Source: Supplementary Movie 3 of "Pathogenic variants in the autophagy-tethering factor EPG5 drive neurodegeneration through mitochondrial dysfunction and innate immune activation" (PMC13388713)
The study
The authors use skin fibroblasts and iPSC-derived neurons from patients with pathogenic EPG5 variants (Vici syndrome and related disorders) to examine mitochondrial function, mitochondrial calcium handling and mitochondrial DNA (mtDNA).

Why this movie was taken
It is the drug-pretreated counterpart of a movie of patient cells given histamine alone. Live patient 1 fibroblasts (homozygous EPG5 p.Gln336Arg) were pretreated with 10 µM Ru360, an inhibitor of the mitochondrial calcium uniporter, then given 10 µM histamine, which raises cytosolic calcium; on-screen text lists the drugs present. Left: TMRM (red, mitochondrial membrane potential; dimmer means depolarised) and PicoGreen (green, DNA; mtDNA is scored as puncta outside the nucleus). Right: same field, mito-Fura-2 ratio (mitochondrial calcium, blue low to red high, range 0-0.85). Single confocal plane. Stated imaging interval 12.5 s; the printed clock runs 00:00 to 22:35 (presumably min:s) over 45 frames, so the file may skip time points. Scale bar 10 µm.

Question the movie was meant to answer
With the uniporter inhibited, what happens to mitochondrial calcium, membrane potential and mtDNA position after histamine?

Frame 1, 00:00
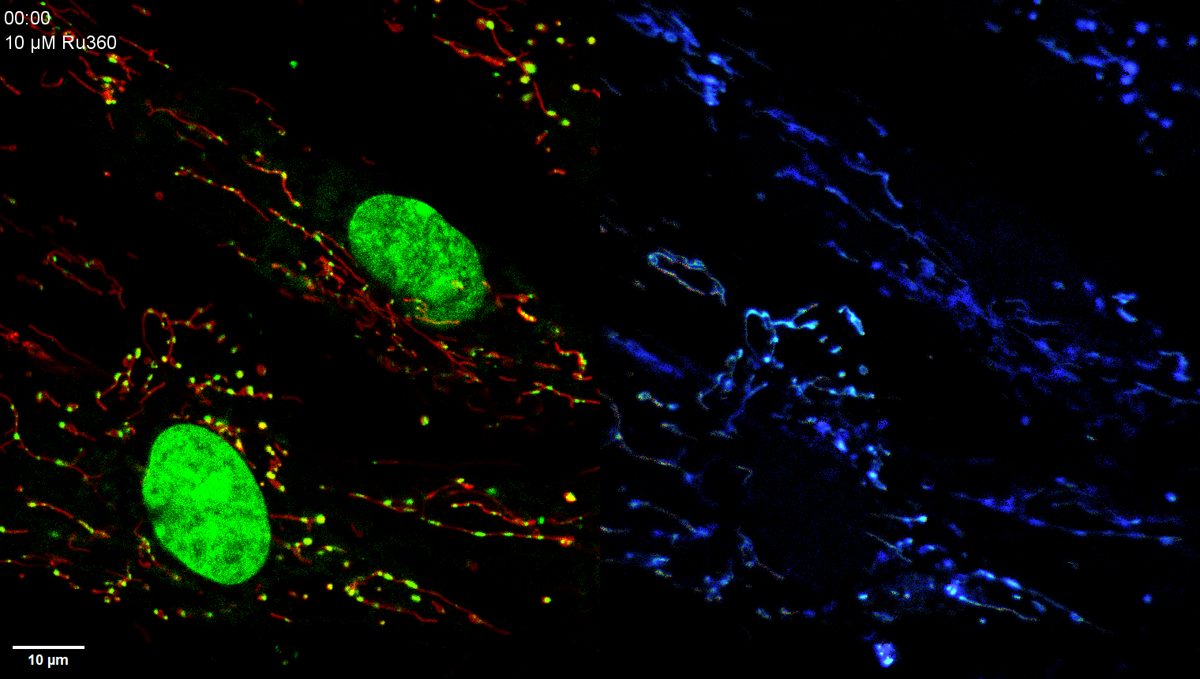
These are skin fibroblasts from a patient whose EPG5, which normally tethers autophagosomes to late endosomes and lysosomes for fusion, carries a homozygous missense variant, so worn mitochondria are probably cleared poorly. Respiration keeps the mitochondrial matrix negative, and that voltage both retains TMRM and drives calcium in through the uniporter. Histamine typically acts through H1 receptors, Gq and IP3 to release ER calcium, much of it next to mitochondria. A modest uptake stimulates metabolism; overload can open the permeability transition pore, collapse the potential and, in some settings, let mtDNA escape. Ru360 should close the entry step, testing whether any damage depends on it, although its passage into intact cells is variable.

Only Ru360 is present now, so this is the baseline. Mitochondria in at least two cells hold TMRM and are therefore polarised. Many are long, thin tubules with PicoGreen-stained nucleoids spaced along them, while others, beside the lower nucleus and in a neighbouring cell, are short or rounded with large puncta, so some remodelling precedes histamine. A few puncta show little TMRM; they could lie in depolarised or out-of-plane mitochondria, so they do not establish release. Matrix calcium is mostly low, but somewhat higher in part of the lower cell's network, showing that resting levels differ between mitochondria.

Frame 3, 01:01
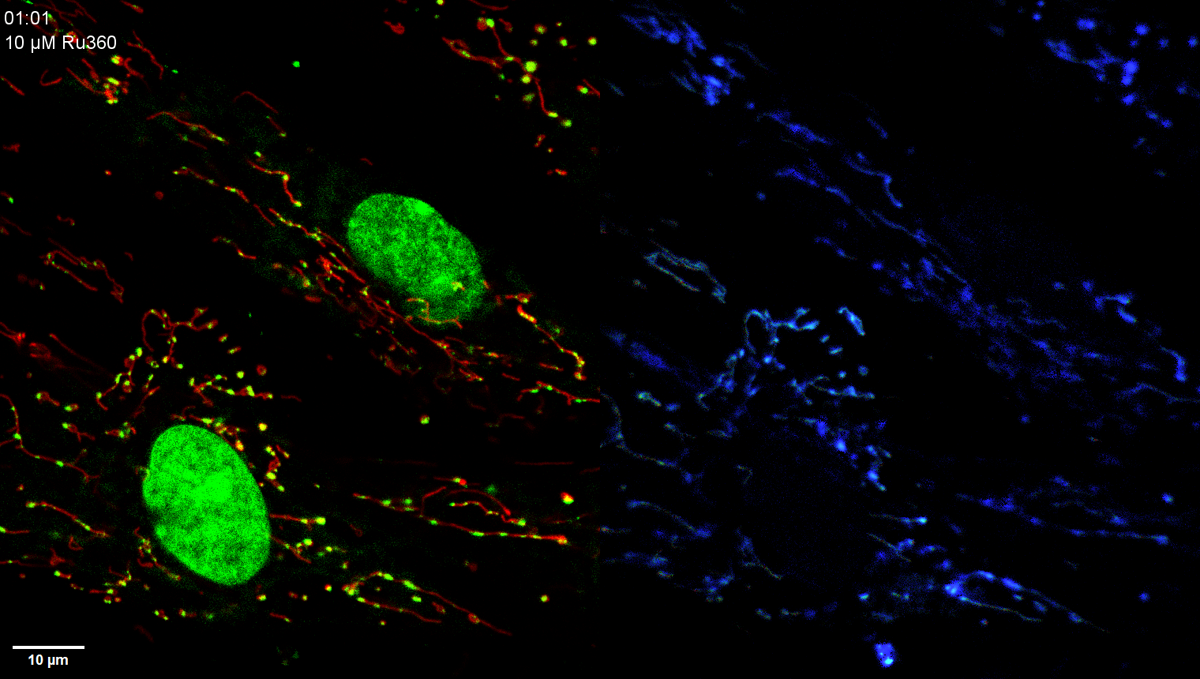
The patient's mitochondria hold a steady resting state over this first minute with Ru360 alone. The tubules and rounded mitochondria keep their TMRM, so respiration is still sustaining the membrane potential, and most nucleoids stay at the same positions along the same organelles, with no visible dispersal of mtDNA. Ru360 is therefore not acutely depolarising these cells, and blocking the uniporter need not do so, because proton pumping does not depend on calcium entry.

The mito-Fura-2 signal fades slightly in both cells, including the looped mitochondrion above the lower nucleus, but the lower cell's network still reads higher than its neighbour's. Continued calcium export with entry blocked could lower the matrix level a little. However, the signal weakens more than its ratio hue shifts, so dye bleaching or a small focus drift is at least as likely. Matrix calcium shows no spontaneous rise before histamine.

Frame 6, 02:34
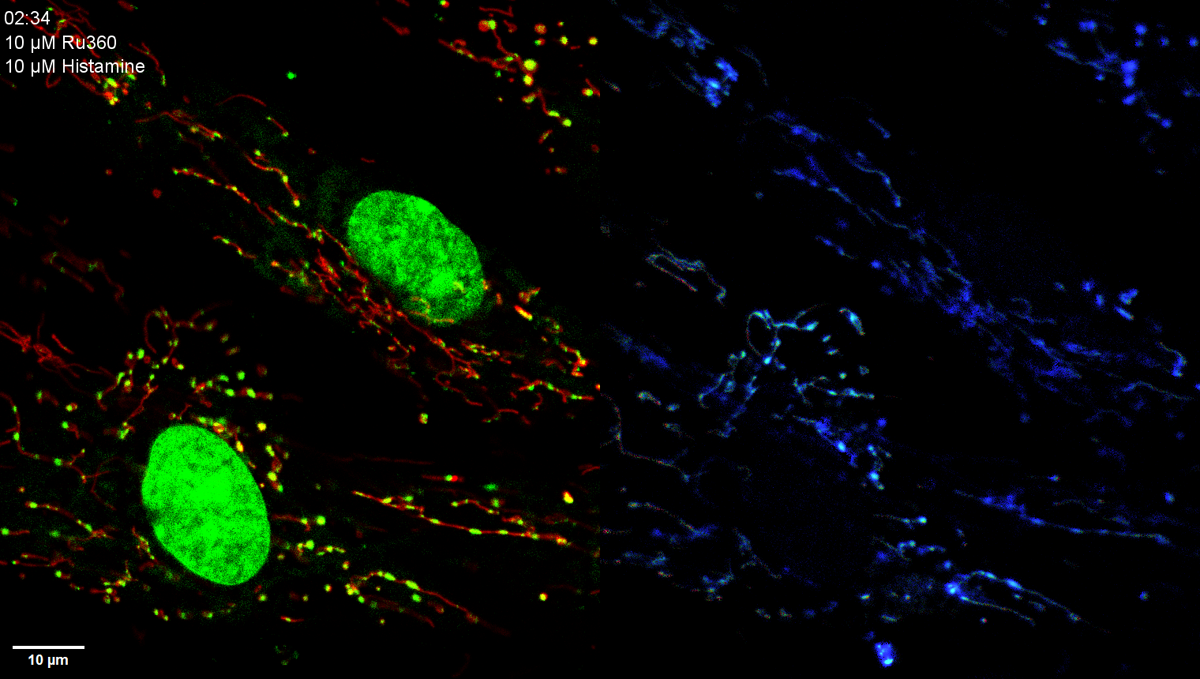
The patient cells now have histamine as well as Ru360, and their mitochondria show no calcium rise that can be told apart from a change of focus. Nothing changes when histamine is first listed at 02:03. By 02:34 the mito-Fura-2 ratio edges up in the lower cell's loop and neighbouring mitochondria, which already read highest, while the tubules beside the upper nucleus stay near their floor. Histamine has probably released ER calcium, though no cytosolic signal is shown to confirm it, and incomplete uniporter block could let a little of that calcium into the matrix.

However, in the same half minute PicoGreen brightens by about 40% in the upper nucleus and 20% in the lower one, which matrix calcium cannot do. TMRM also rises by about a quarter in the upper cell's perinuclear tubules and falls in the loop as it blurs. One small move of the focal plane explains all of these, so the loop's lost TMRM is not good evidence of depolarisation. Mitochondria remain polarised and nucleoids still sit along them, giving no sign of pore opening or mtDNA release.

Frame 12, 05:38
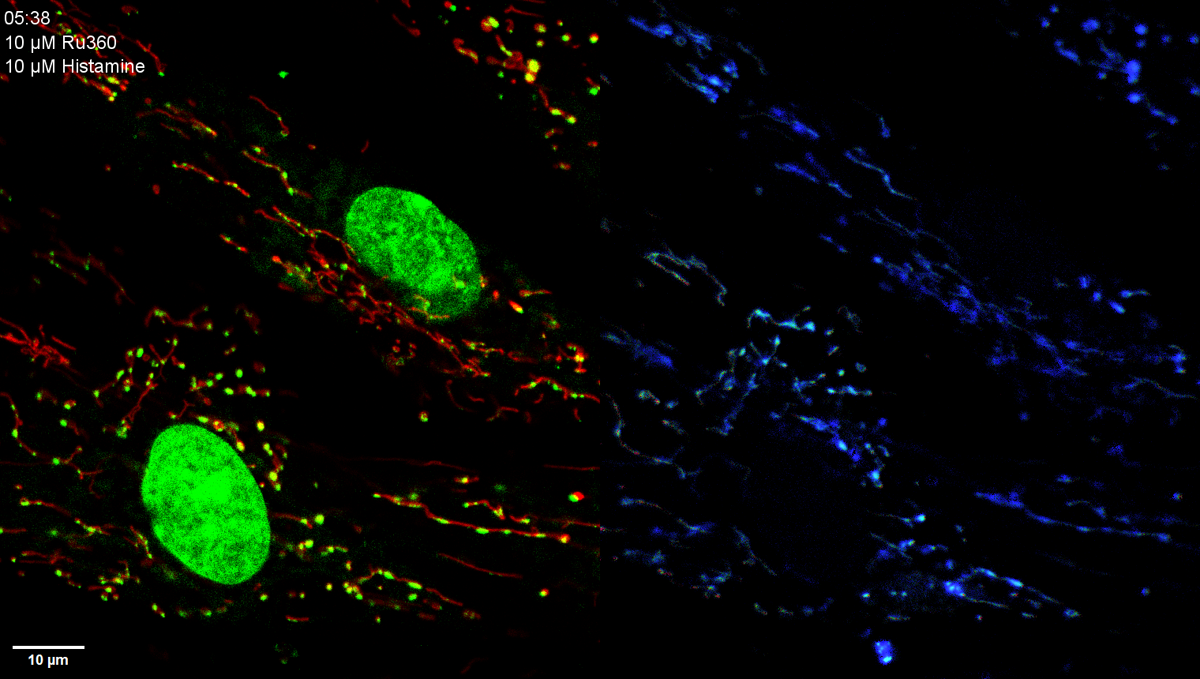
Three more minutes of histamine bring no calcium overload, but one mitochondrion loses its potential. In a neighbouring cell beyond the upper nucleus, a rounded mitochondrion is TMRM-bright at 04:37 and empty at 05:08, while mito-Fura-2 still marks it at a low ratio, so it has depolarised without overload rather than left the plane. Its large nucleoid is still sharp in the first frame without TMRM, then fades almost completely by 05:38. That could be mtDNA release, but PicoGreen is a cyanine dye, and the cyanine DNA dye SYBR Gold needs an intact potential to stain nucleoids (PMC6143240), so dye leaving after the voltage falls would look the same.

Other mitochondria keep TMRM and their nucleoids. The mito-Fura-2 ratio stays low in the upper cell and shows no second rise in the lower cell, as expected if Ru360 restricts entry. TMRM in the lower cell's loop recovers by 05:08 and wavers again, which suits focus. The network keeps remodelling: the loop opens out, and the upper cell's long tubules appear as shorter pieces, with a few small rings below its nucleus. Stretches that vanish from TMRM and mito-Fura-2 together have probably left the plane.

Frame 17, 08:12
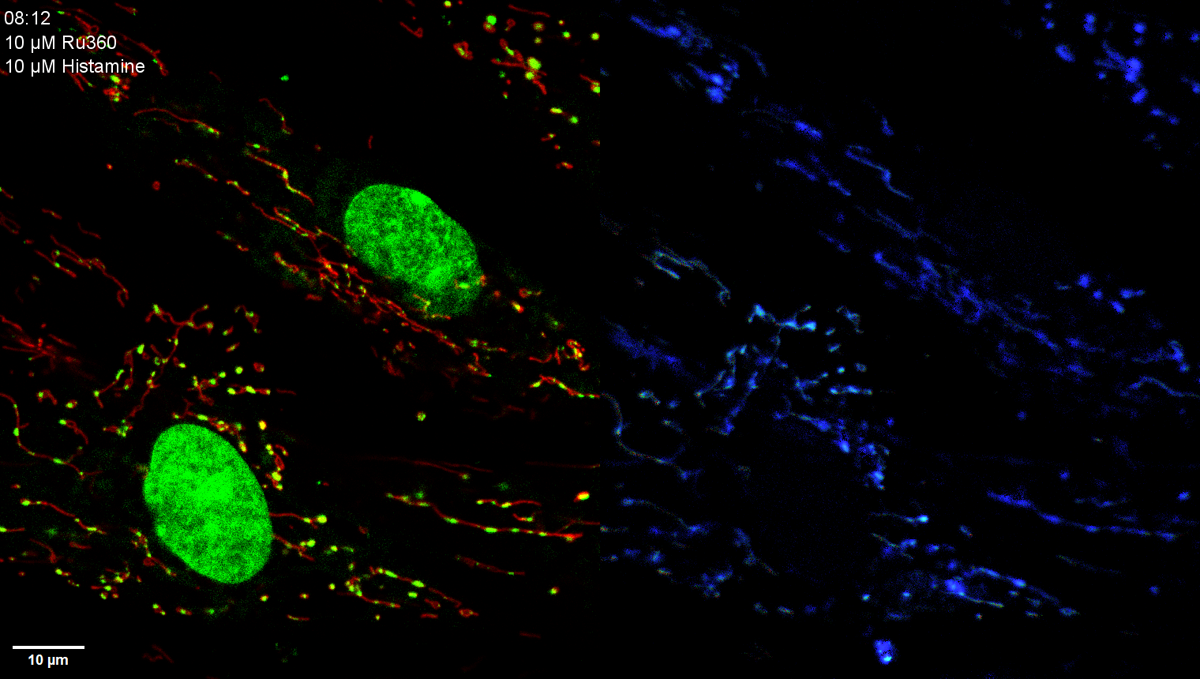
The patient's mitochondria settle further over these two and a half minutes, about six minutes after histamine first appears. The lower cell's perinuclear network keeps its slightly higher mito-Fura-2 ratio but shifts a little toward low calcium, while the upper cell stays low. Matrix exporters, probably the sodium/calcium exchanger NCLX among them, could be clearing a small load as ER release wanes. Both nuclei dim in PicoGreen at the same time, though, so a drift of the focal plane is at least as likely.

The rounded mitochondrion that collapsed in the neighbouring cell still has no TMRM but keeps mito-Fura-2, so its loss of potential has lasted at least three minutes without spreading through that cell. Elsewhere TMRM still marks tubules and rounded mitochondria alike, and the curved tubules above the lower cell become brighter as they sharpen, which argues against a general collapse. Tubules bend and slide slowly without progressive fragmentation. The other nucleoids stay in rows along the tubules or inside the rounded mitochondria, so there is no wider sign of mtDNA release.

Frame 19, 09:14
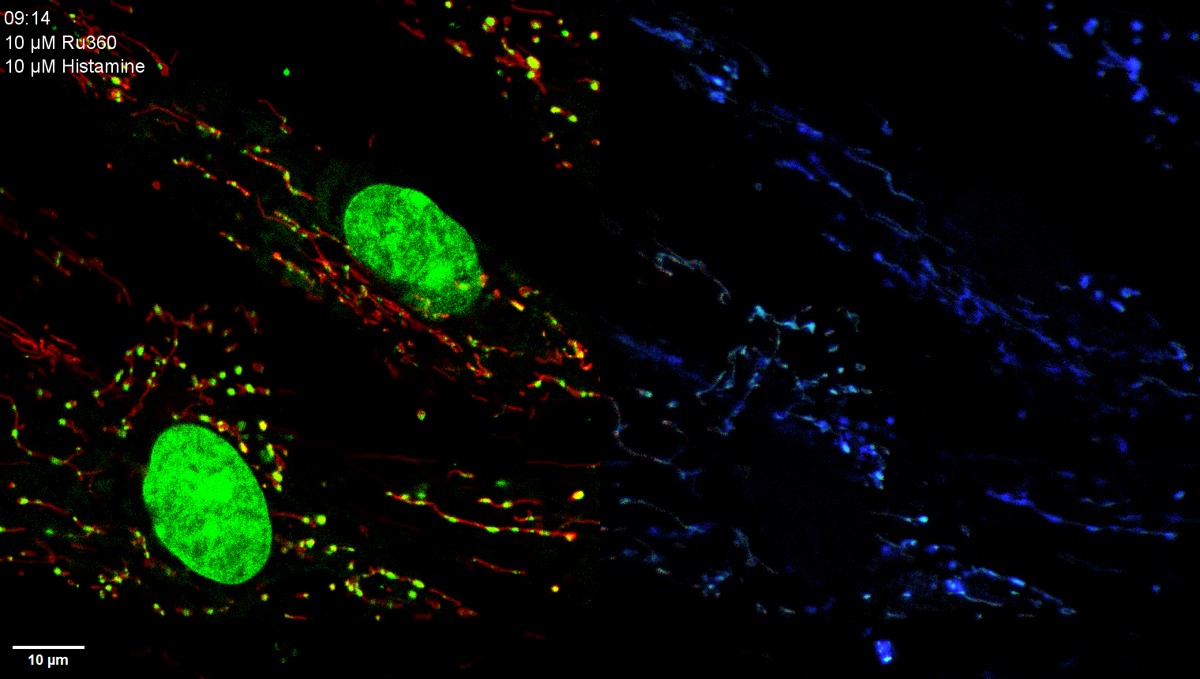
The patient's mitochondria do not visibly change state this minute. In the lower cell, the branched mitochondria above the nucleus lose a little TMRM while their mito-Fura-2 ratio edges back up, but PicoGreen brightens by 15 to 30% in both nuclei between 08:43 and 09:14, and the branches blur as they dim. A small calcium leak past Ru360 would not brighten nuclear DNA, so a refocus is the simpler reading of both changes. The upper cell's tubules stay low in matrix calcium and gain TMRM, as expected if the plane now cuts them better.

Several rounded mitochondria beside the lower nucleus look dominated by PicoGreen, but their TMRM is reduced rather than lost and their nucleoids hold nearly the same positions, unlike the mitochondrion that emptied at 05:08. The tubules remain continuous and do not fragment further, so the uniporter-blocked network is holding its charge without taking up measurable calcium.

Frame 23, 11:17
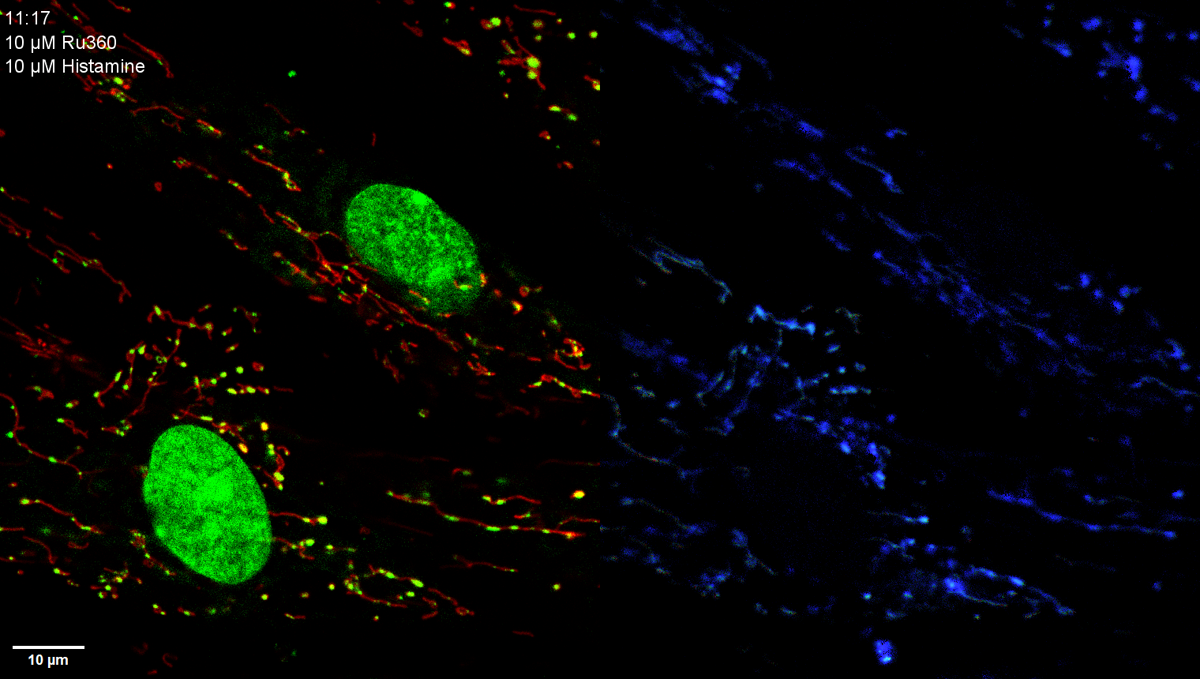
Part of one mitochondrion loses its membrane potential and regains it within about a minute. To the lower right of the lower nucleus, the lower limb of a looped mitochondrion is empty of TMRM at 10:16 and 10:46, while the upper limb keeps its own; by 11:17 the limb is polarised again along the same path. Mito-Fura-2 marks it throughout and even brightens while TMRM is gone, so it did not leave the plane. The sharp limit between limbs suggests they were electrically separate. A brief opening of the permeability transition pore or another transient proton leak would act this fast; light exposure could promote either.

The limb's nucleoids fade while TMRM is gone and brighten at the same places as it returns. PicoGreen staining therefore seems to follow the potential, and its loss alone cannot be read as mtDNA release.

Elsewhere the mitochondria stay polarised. The lower cell's mito-Fura-2 ratio falls back slightly and the upper cell stays low. Many nucleoids look fainter, particularly in the upper cell, but both nuclei dim too, so bleaching or defocus explains that better than mtDNA loss.

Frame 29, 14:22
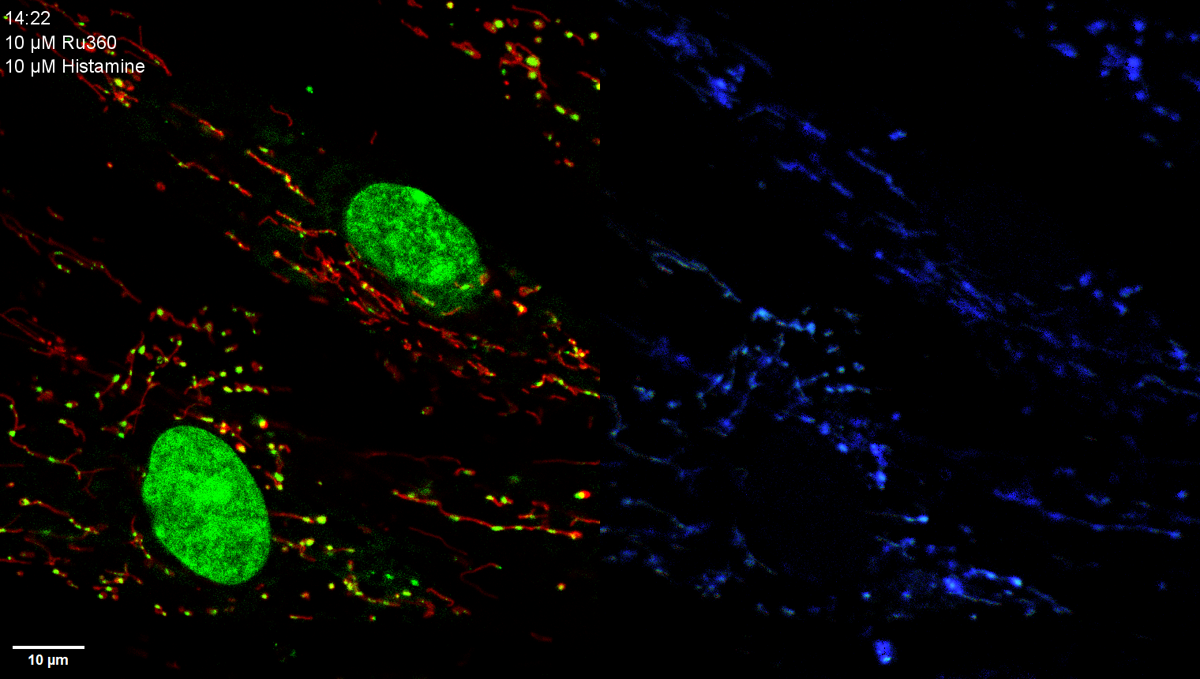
One branch of the lower cell's mitochondrial network abruptly loses its membrane potential, about twelve minutes after histamine was first listed. To the lower right of the lower nucleus, the upper limb of the looped mitochondrion is TMRM-bright at 13:20, nearly empty at 13:51 and empty at 14:22, while the lower limb and the next tubule keep TMRM. Mito-Fura-2 outlines the whole branch with no jump in ratio, so neither defocus nor calcium overload readily explains the collapse. A permeability transition triggered by something other than calcium, or local light damage, is possible.

Its nucleoids stay sharp at 13:51, then shrink within a diffuse PicoGreen haze at 14:22, although both nuclei are dimming. This could be mtDNA dispersing, but dye leaving a depolarised matrix would also spread like this, so release is unproven.

In the upper cell, the end of one tubule loses TMRM at about 12:20 and recovers by 13:20, another reversible depolarisation. Beside its nucleus, TMRM-bright tubules slide and the open arch gives way to shorter, packed segments, probably by transport with some fission or tilting. Most mitochondria stay polarised and low in calcium.

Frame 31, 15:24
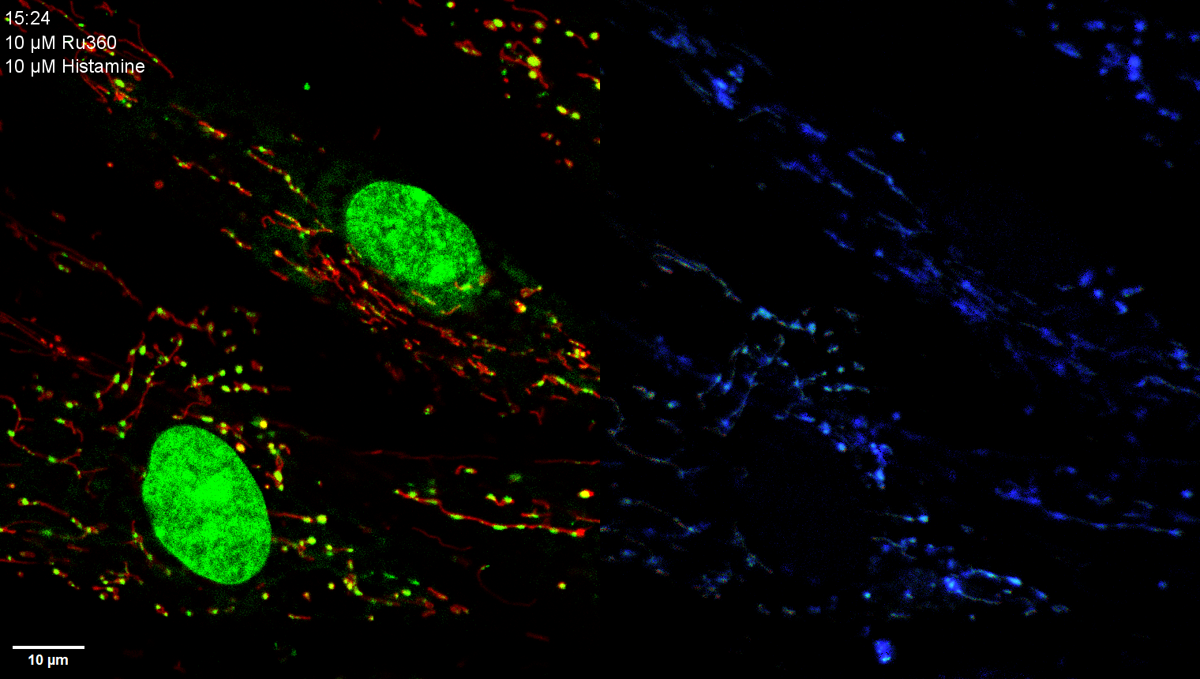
The collapsed branch stays depolarised while most of the patient's mitochondria hold their potential, about thirteen minutes after histamine was first listed. To the lower right of the lower nucleus it still lacks TMRM but keeps mito-Fura-2, so this is not the brief loss seen in its lower limb at 10:16. Its nucleoids remain as smaller puncta, and the haze around them weakens a little. By 15:24 a single rounded mitochondrion just beyond the upper nucleus also loses its TMRM while mito-Fura-2 remains, so failures can strike one small organelle at a time. TMRM persists in the packed tubules beside the upper nucleus, which slide and bend without progressive fragmentation.

The lower cell's mito-Fura-2 ratio edges up while the upper cell stays low. PicoGreen strengthens by about a fifth in both nuclei, many nucleoids and the haze around the upper nucleus. Because nuclear DNA brightens too, a focus shift explains these changes better than a calcium leak or mtDNA release. The recovery also makes bleaching a less likely cause of the dimming at 11:17.

